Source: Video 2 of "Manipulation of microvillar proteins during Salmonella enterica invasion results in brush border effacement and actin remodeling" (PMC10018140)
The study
The authors infect polarized epithelial cell monolayers with Salmonella enterica serovar Typhimurium and use live imaging, bacterial mutants and drugs to study how the host actin cytoskeleton behaves during infection.

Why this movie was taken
It compares infection under two actin drugs. Latrunculin B binds actin monomers and prevents polymerization; cytochalasin D binds the barbed ends of filaments. MDCK cells (canine kidney epithelium) expressing Lifeact-eGFP, which labels F-actin (grey), were infected with wild-type Salmonella (red). Three panels, labelled in the first frame: left, DMSO (solvent control); middle, cytochalasin D 1 µM ("Cyt"); right, latrunculin B 1 µM. Spinning disc microscopy. Each panel has its own clock (h:min:s), starting at 0 and ending at about 57 min (left and right) or 60 min (middle). The clocks differ slightly, so compare panels by their printed times. Scale bars 5 µm.

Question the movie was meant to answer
How do host F-actin and the interaction of bacteria with the cells compare over about an hour between solvent and each drug?

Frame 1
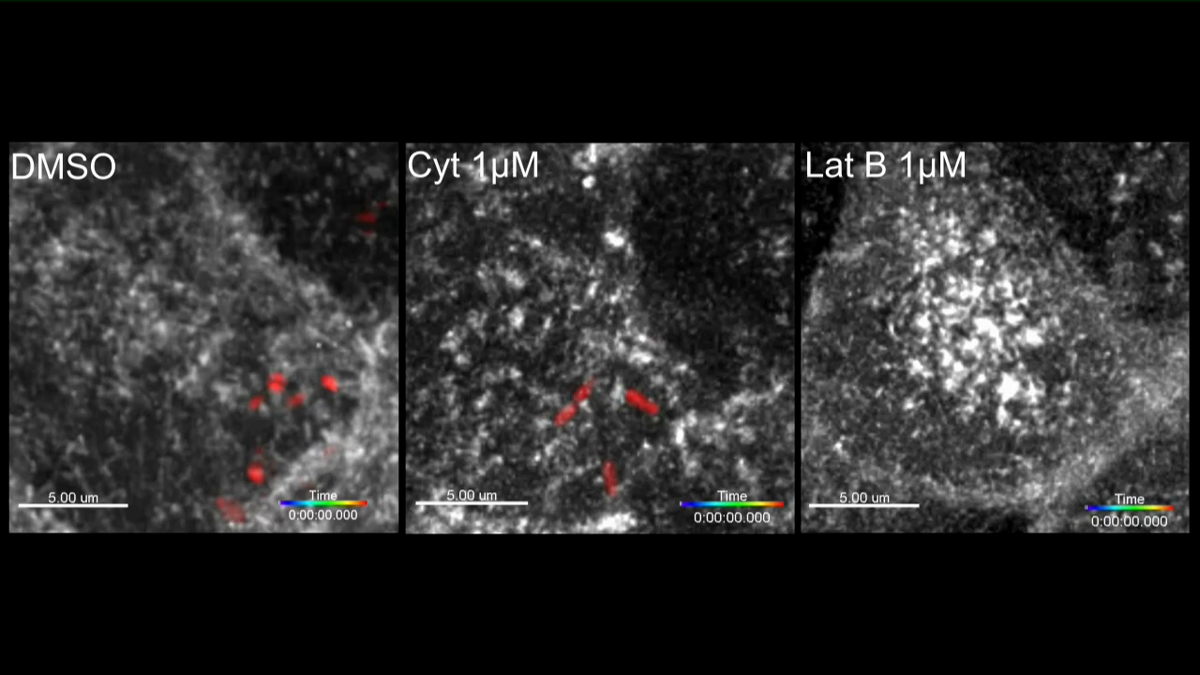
These MDCK cells form a polarized sheet, and their apical surface carries microvilli, each built on a bundle of actin filaments, above a cortical network that joins the actin belts at cell-cell junctions. In other work, Salmonella docks on this surface and injects effectors through its SPI-1 type III secretion system. SopE and SopB activate host Rho-family GTPases, while SipA and SipC act on actin directly, so Arp2/3 and formins build a ruffle that engulfs the bacterium. The drugs test how far this depends on new polymerization: latrunculin B withholds monomers, and cytochalasin D blocks barbed-end growth.

At time zero, the DMSO cell has a fine, fairly even Lifeact mesh, probably microvilli and cortex, with denser F-actin along its edges. Several bacteria lie over it, some as compact spots, perhaps standing end-on, but none has a clear ruffle. Under cytochalasin D, F-actin is gathered into coarse, separate clumps, as expected when filaments are capped and collapse into aggregates; three rod-shaped bacteria lie among them. The latrunculin B cell keeps fine puncta and edge actin plus a dense central patch of bright foci. No bacterium is visible there, so this patch could be clustered microvilli or drug-altered actin, and cannot yet be called an invasion response.

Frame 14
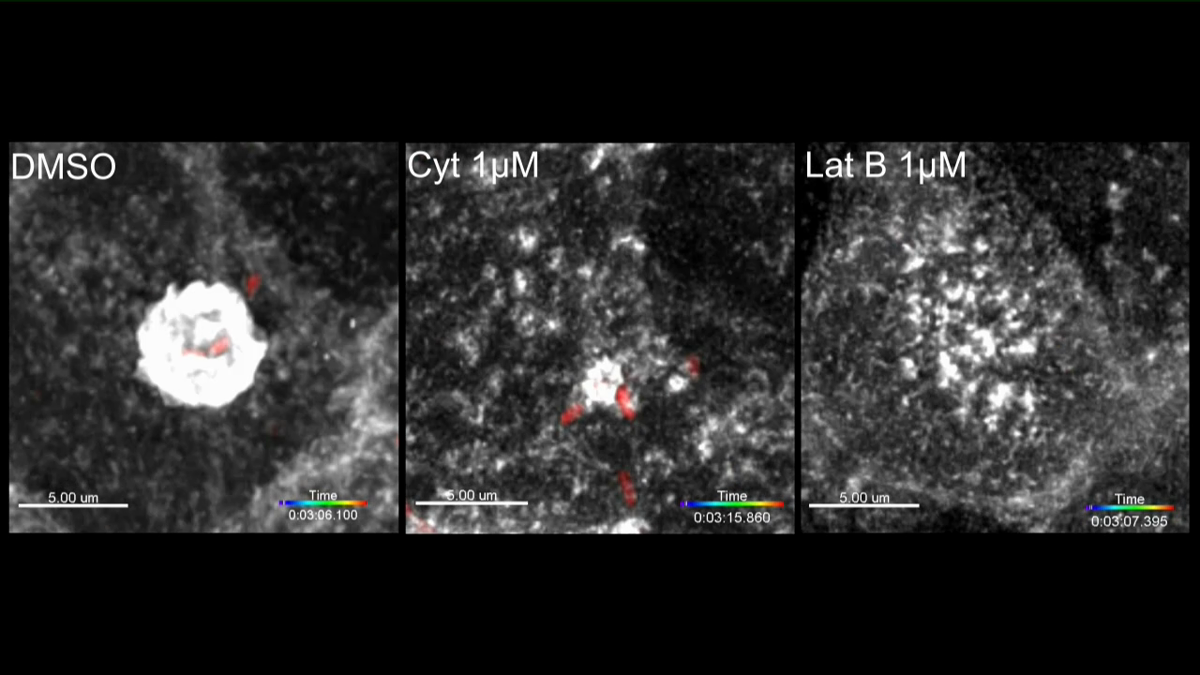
The DMSO cell has built a ruffle around a docked bacterium within about two minutes. The bacteria seen at time zero were probably swimming, since they are gone by 0:37. By 1:14 a doublet about 3 µm long, two rods end to end or one dividing bacterium, lies mid-cell with faint F-actin at one end. A dense patch covers its middle by 1:52, and F-actin about 3 µm across surrounds it by 2:29, doubling to 6 µm by 3:06. The edge advances at roughly 2.5 µm/min with the bacteria inside, which fits injected effectors activating Rac/Cdc42 and Arp2/3-driven branching at the membrane. The Lifeact mesh elsewhere on this cell begins to dim by 3:06.

Under cytochalasin D, F-actin gathers more slowly, first at the tip of one rod (0:39) and then as a compact 2 µm cluster over the near end of another. The cell apparently still receives the signal, but capped barbed ends probably limit outward growth.

In latrunculin B, one bacterium appears at 2:30 and is gone by 3:07 with no local actin response. The central foci thin slightly, so they are probably not an invasion site. With so brief a contact, this cell does not yet test ruffling.

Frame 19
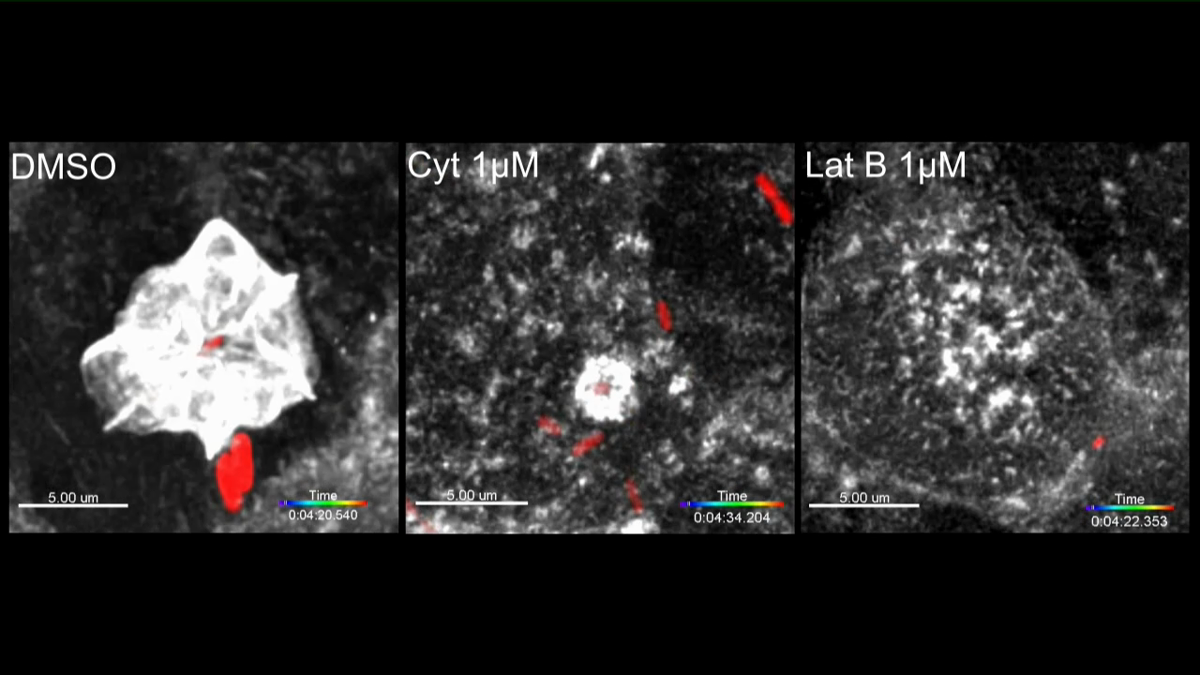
The DMSO cell keeps pushing its ruffle outward, from about 6 to 10–11 µm across in 75 seconds, so the edge still advances at roughly 2 µm/min. At the same time its apical mesh dims by about half far from the ruffle, while both neighbouring cells stay as bright as before. The cell is therefore losing microvillar or cortical F-actin across its surface, probably because the ruffle draws on the same actin pool and microvilli are effaced; in other work, wild-type Salmonella strips MDCK microvilli as it ruffles (PMC11183102). The smooth rim breaks into pointed, folded sheets, as expected if branched polymerization continues and the extensions bend. The bacteria at the centre show less of their length, probably because they are being covered or tilted. A second rod touches the rim and then disappears, and a larger bacterial mass lies against the opposite edge.

Under cytochalasin D, the F-actin cluster grows to about 2.7 µm and now surrounds a faint bacterium. Actin still assembles or gathers here, several-fold more slowly and without sheets.

In latrunculin B, a bacterium reaches the cell edge without a local actin response, and the central foci persist.

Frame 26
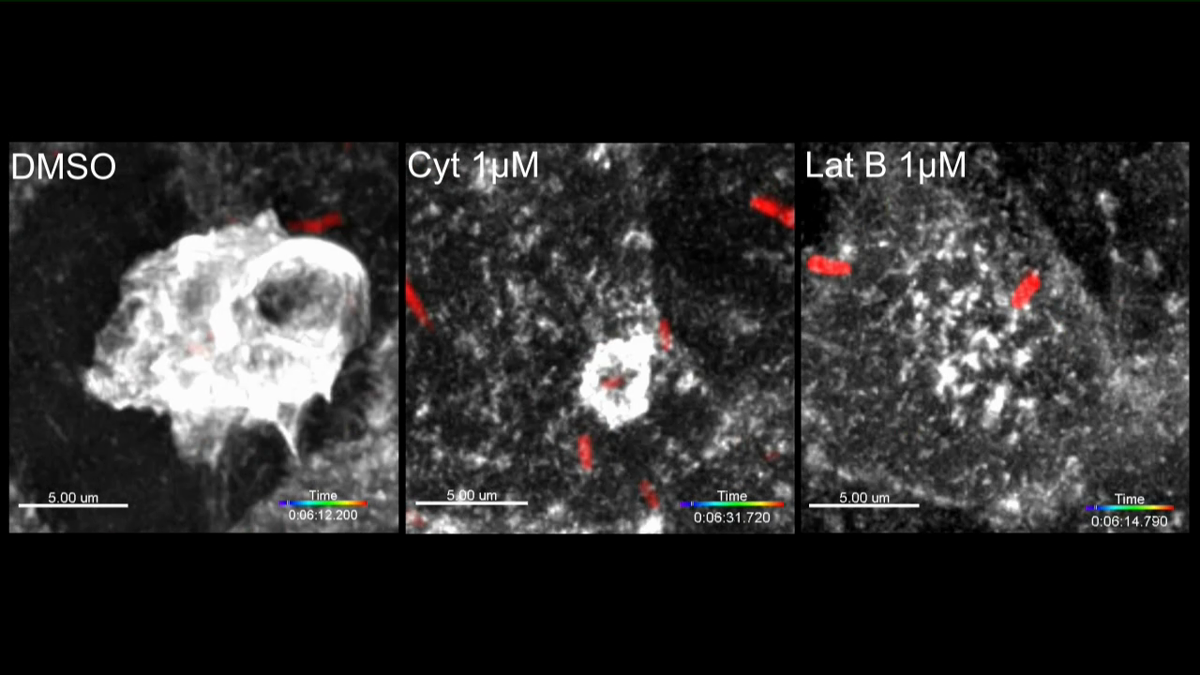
The DMSO cell's ruffle stops widening and reshapes. It reaches about 13 µm by 5:35 and is no wider at 6:12, while a small gap grows into a hollow about 4 µm across, bounded by a thick, curved F-actin rim. This looks like a macropinocytic cup, probably sheets curling over and trapping fluid, though closure is not visible. The central bacterium is now barely detectable, either engulfed or masked by the dense actin. Several rods crowd the rim at 4:57, but few remain by 6:12, so most visits were brief.

Under cytochalasin D, the cluster becomes a collar about 3.5 by 4 µm around its bacterium, extending toward a neighbouring rod. Signalling evidently still recruits or assembles F-actin here, but broad sheets do not form, consistent with barbed-end capping.

In latrunculin B, three bacteria are present at 5:37. By 6:14 two rods are seen, in different positions, so they are probably still swimming or loosely attached. No actin gathers beside them, but contact remains too short to show that ruffling is blocked.

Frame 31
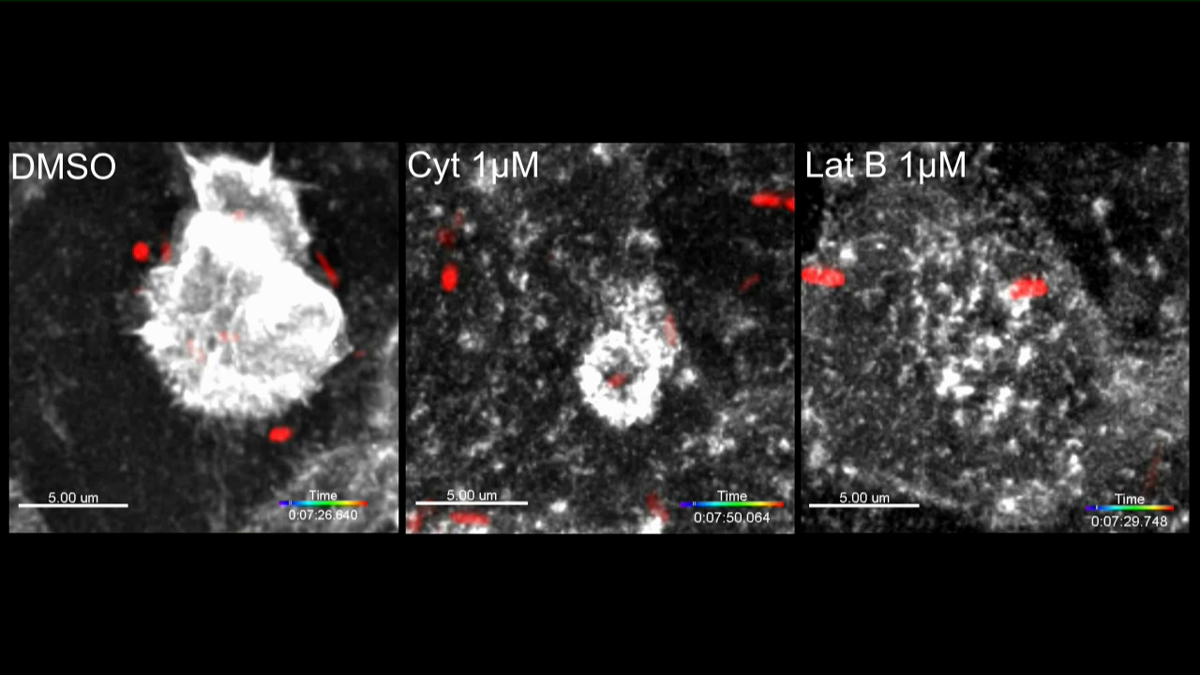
The DMSO cell pulls in part of its ruffle while a new protrusion starts at its border with the dimmer neighbouring cell. The main body shrinks from about 13 to 10 µm across, and the hollow stays open at 6:49 but is filled with F-actin by 7:26. The cup has probably closed or folded over, though a sealed macropinosome is not resolved. Where a rod touched the rim at 6:49, a small projection widens into a spiked sheet about 5–6 µm across by 7:26, so this bacterium may have triggered a second burst of polymerization; a faint bacterial signal lies at its base. Two faint rods within the main ruffle lie within about 1 µm of where the original doublet docked, so they are probably those bacteria, now under or inside the actin.

Under cytochalasin D, the collar rounds up at about 4 µm and barely enlarges, with its bacterium still central and looser F-actin reaching the neighbouring rod. Another rod only brushes it.

In latrunculin B, two rods hold nearly the same positions for 75 seconds, one pivoting, so they now look attached rather than swimming. No ruffle forms; a bright focus touches the central rod but hardly differs yet from the surrounding ones. This contact is a better test of ruffling, but still short.

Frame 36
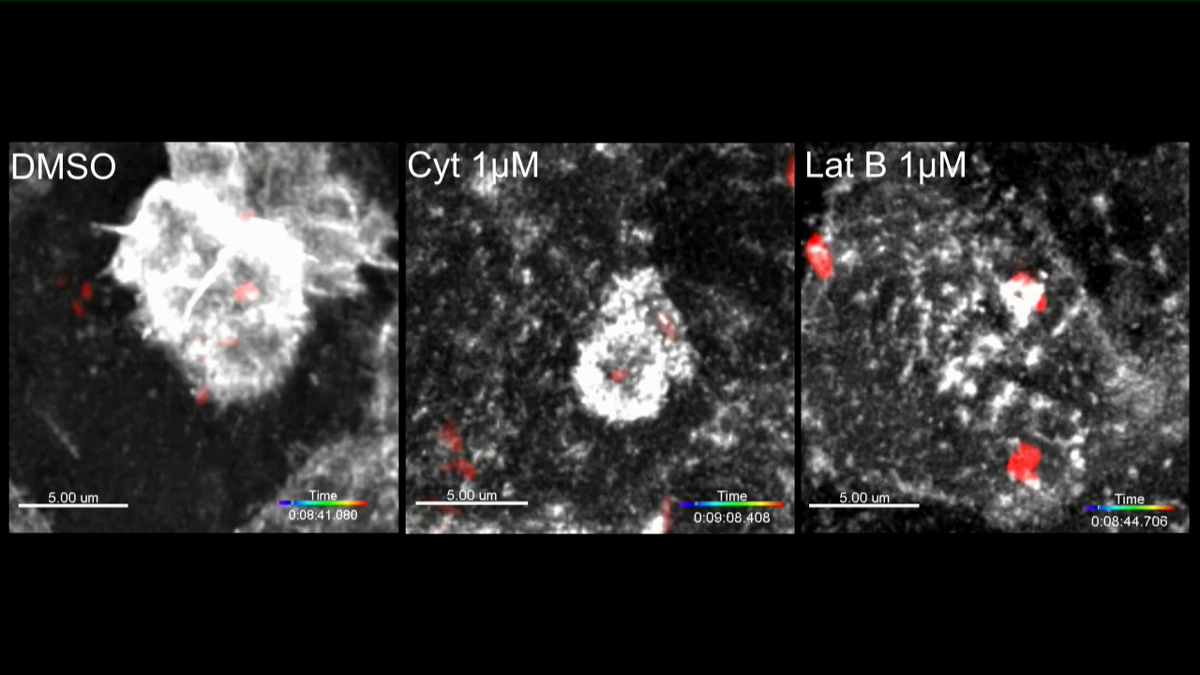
Most protrusive activity in the DMSO panel is now in the second ruffle. It fans out from about 5 µm to at least 10 µm across in 75 seconds, first as a thin sheet with a curved, dense rim at 8:03, then as overlapping folds. It spreads over the dimmer neighbour, meeting the main ruffle along a sharp line near the cell border. Its fainter F-actin could mean thin lamellae, but this neighbour carries little Lifeact, so the bacterium at the border has probably made the neighbour ruffle too. The older body narrows to about 9 µm, its former hollow is no longer distinct, and a new linear fold crosses it. The two faint rods still lie within it, probably enclosed, though depth is unresolved.

Under cytochalasin D, the loose extension densifies around the neighbouring rod and merges with the collar into a pear-shaped mass about 7 µm long. Actin still accumulates at both bacteria, without sheets.

In latrunculin B, F-actin beside the central rod brightens by 8:07 into a compact patch that reaches about 2 µm, with the bacterium curving around it or partly masked. This looks like a local response, probably supported by residual polymerization, although clustering of existing filaments is possible. The bacterium at the cell edge and a newly arrived one lack a comparable patch.

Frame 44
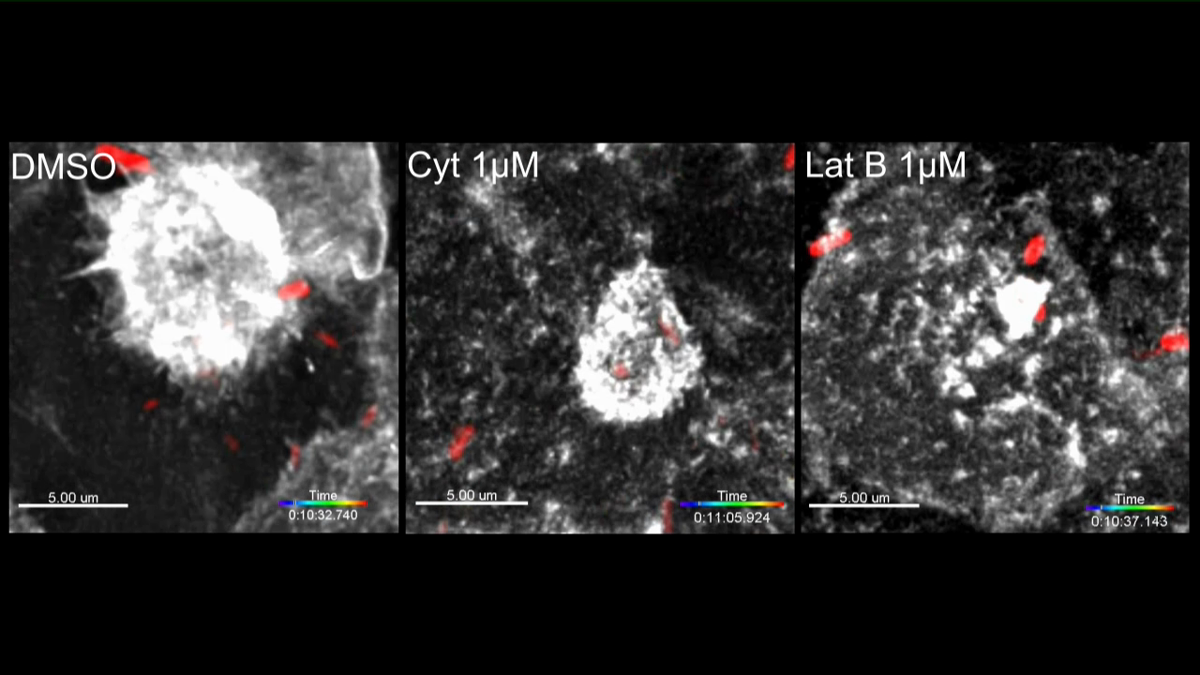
The DMSO cell keeps its main ruffle at about 8.5 by 10 µm but continually remodels it: linear folds at 9:18 give way to a granular mass, while the second ruffle smooths into a thin veil with a dense curved rim by 10:32. Fast filament turnover probably allows this. A pointed projection at 9:55, near where a rod had touched at 9:18, is gone 37 seconds later. Most of the bacterial signal within the ruffle is now masked by F-actin or lies deeper.

Under cytochalasin D, the merged collar stays about 7 µm long and becomes a more even teardrop, with both bacteria nearly fixed in it for two minutes. Assembly has apparently plateaued, leaving a stable structure.

In latrunculin B, the central patch grows to about 2.5 µm and becomes more solid, leaving only a sliver of its bacterium visible. This strengthens the case for a local, compact response, though uptake is not shown. A second rod sits beside it for 75 seconds without its own patch, so contact alone is not sufficient.

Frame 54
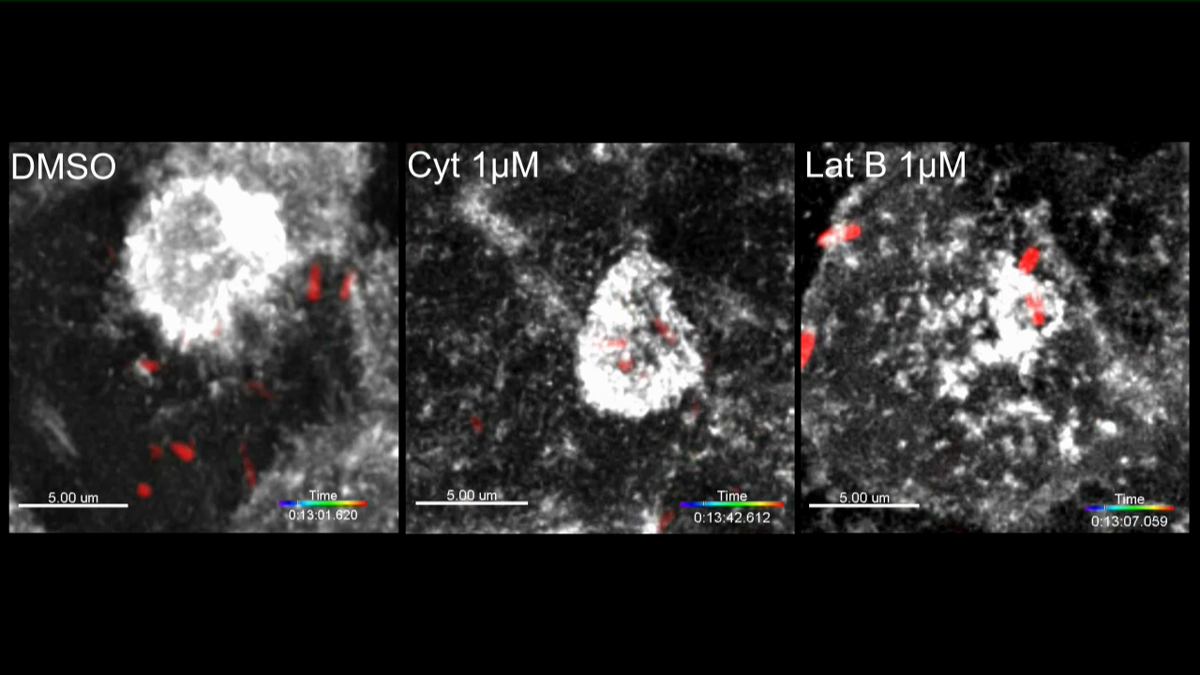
The DMSO cell is resolving its invasion ruffle: protrusion now lags behind retraction and disassembly. The second ruffle's thin veil folds at 11:47, then loses its dense rim by 12:24, leaving granular F-actin. The main body contracts from about 8.5 by 10 µm to 7 by 7.5 µm, with a dense border around a thinner centre. Rac/Cdc42 signalling is probably falling; in other work the effector SptP switches it off. Two faint bacterial signals stay at its lower edge, probably enclosed, while brighter rods nearby come and go.

Under cytochalasin D, the teardrop barely changes at about 7.5 µm, so capped filaments probably turn over slowly. A third bacterium overlies it from 13:03 but shifts position, so it may be only loosely attached.

In latrunculin B, the solid patch loosens from 11:52 into a granular, open collar about 3 by 4 µm, re-exposing its bacterium. That compact state was therefore transient. The neighbouring rod now touches the collar's rim, and uptake remains unproven.

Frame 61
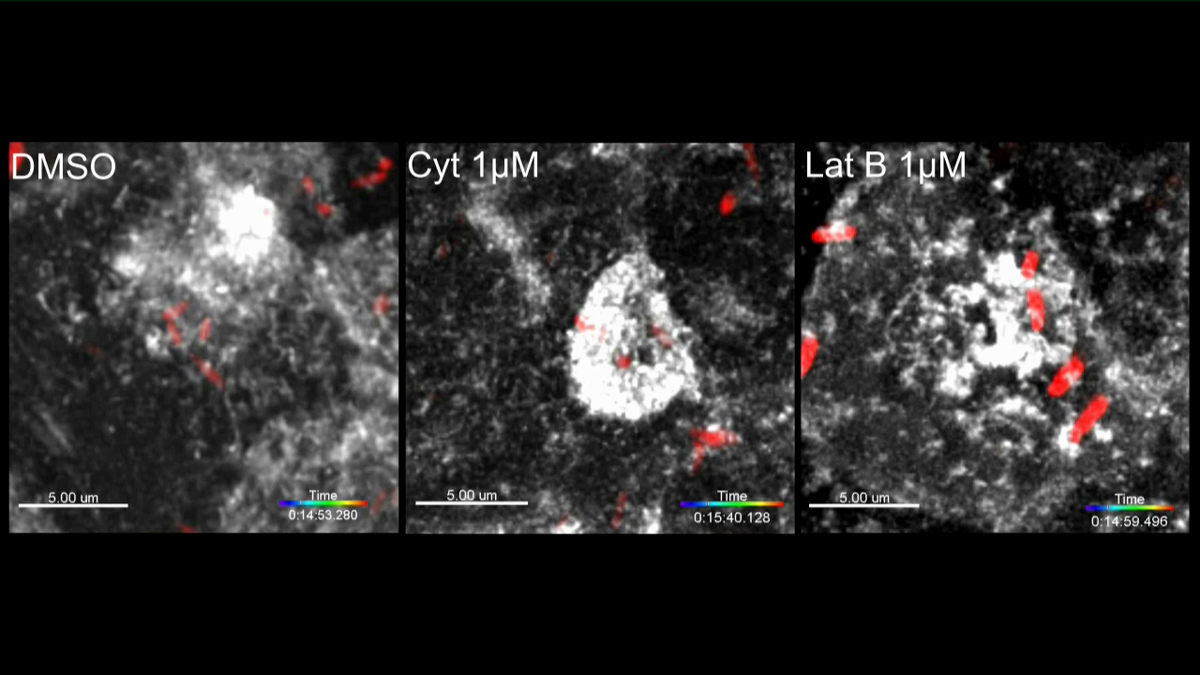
The DMSO cell now dismantles its ruffle. The main body, about 7 µm across, thins and frays until 14:16, then collapses within 37 seconds to a dense core about 3 µm wide in a diffuse F-actin haze. Disassembly has clearly overtaken polymerization, probably because Rac/Cdc42 signalling has ended, giving the broad ruffle a lifetime of roughly 13 minutes. As it retracts, short F-actin filaments reappear on the bare surface around the site, but farther away the apical signal has only begun to recover. The two faint rods are unmasked from 13:39, close to where the original doublet docked, with at least one more beside them by 14:53. Their dimness and steady position fit bacteria already internalized and stripped of F-actin, although depth is unresolved. A faint bacterial signal remains in the core.

Under cytochalasin D, the teardrop persists at about 7.5 µm, opening only a small gap around its central bacterium, so the structure outlasts the solvent ruffle's collapse. The third bacterium shifts again and remains loosely attached.

In latrunculin B, the collar becomes more net-like, with gaps beside its two attached rods. Two more rods settle nearby from 13:44; the F-actin clump beside one predates its arrival, so no new response is evident.

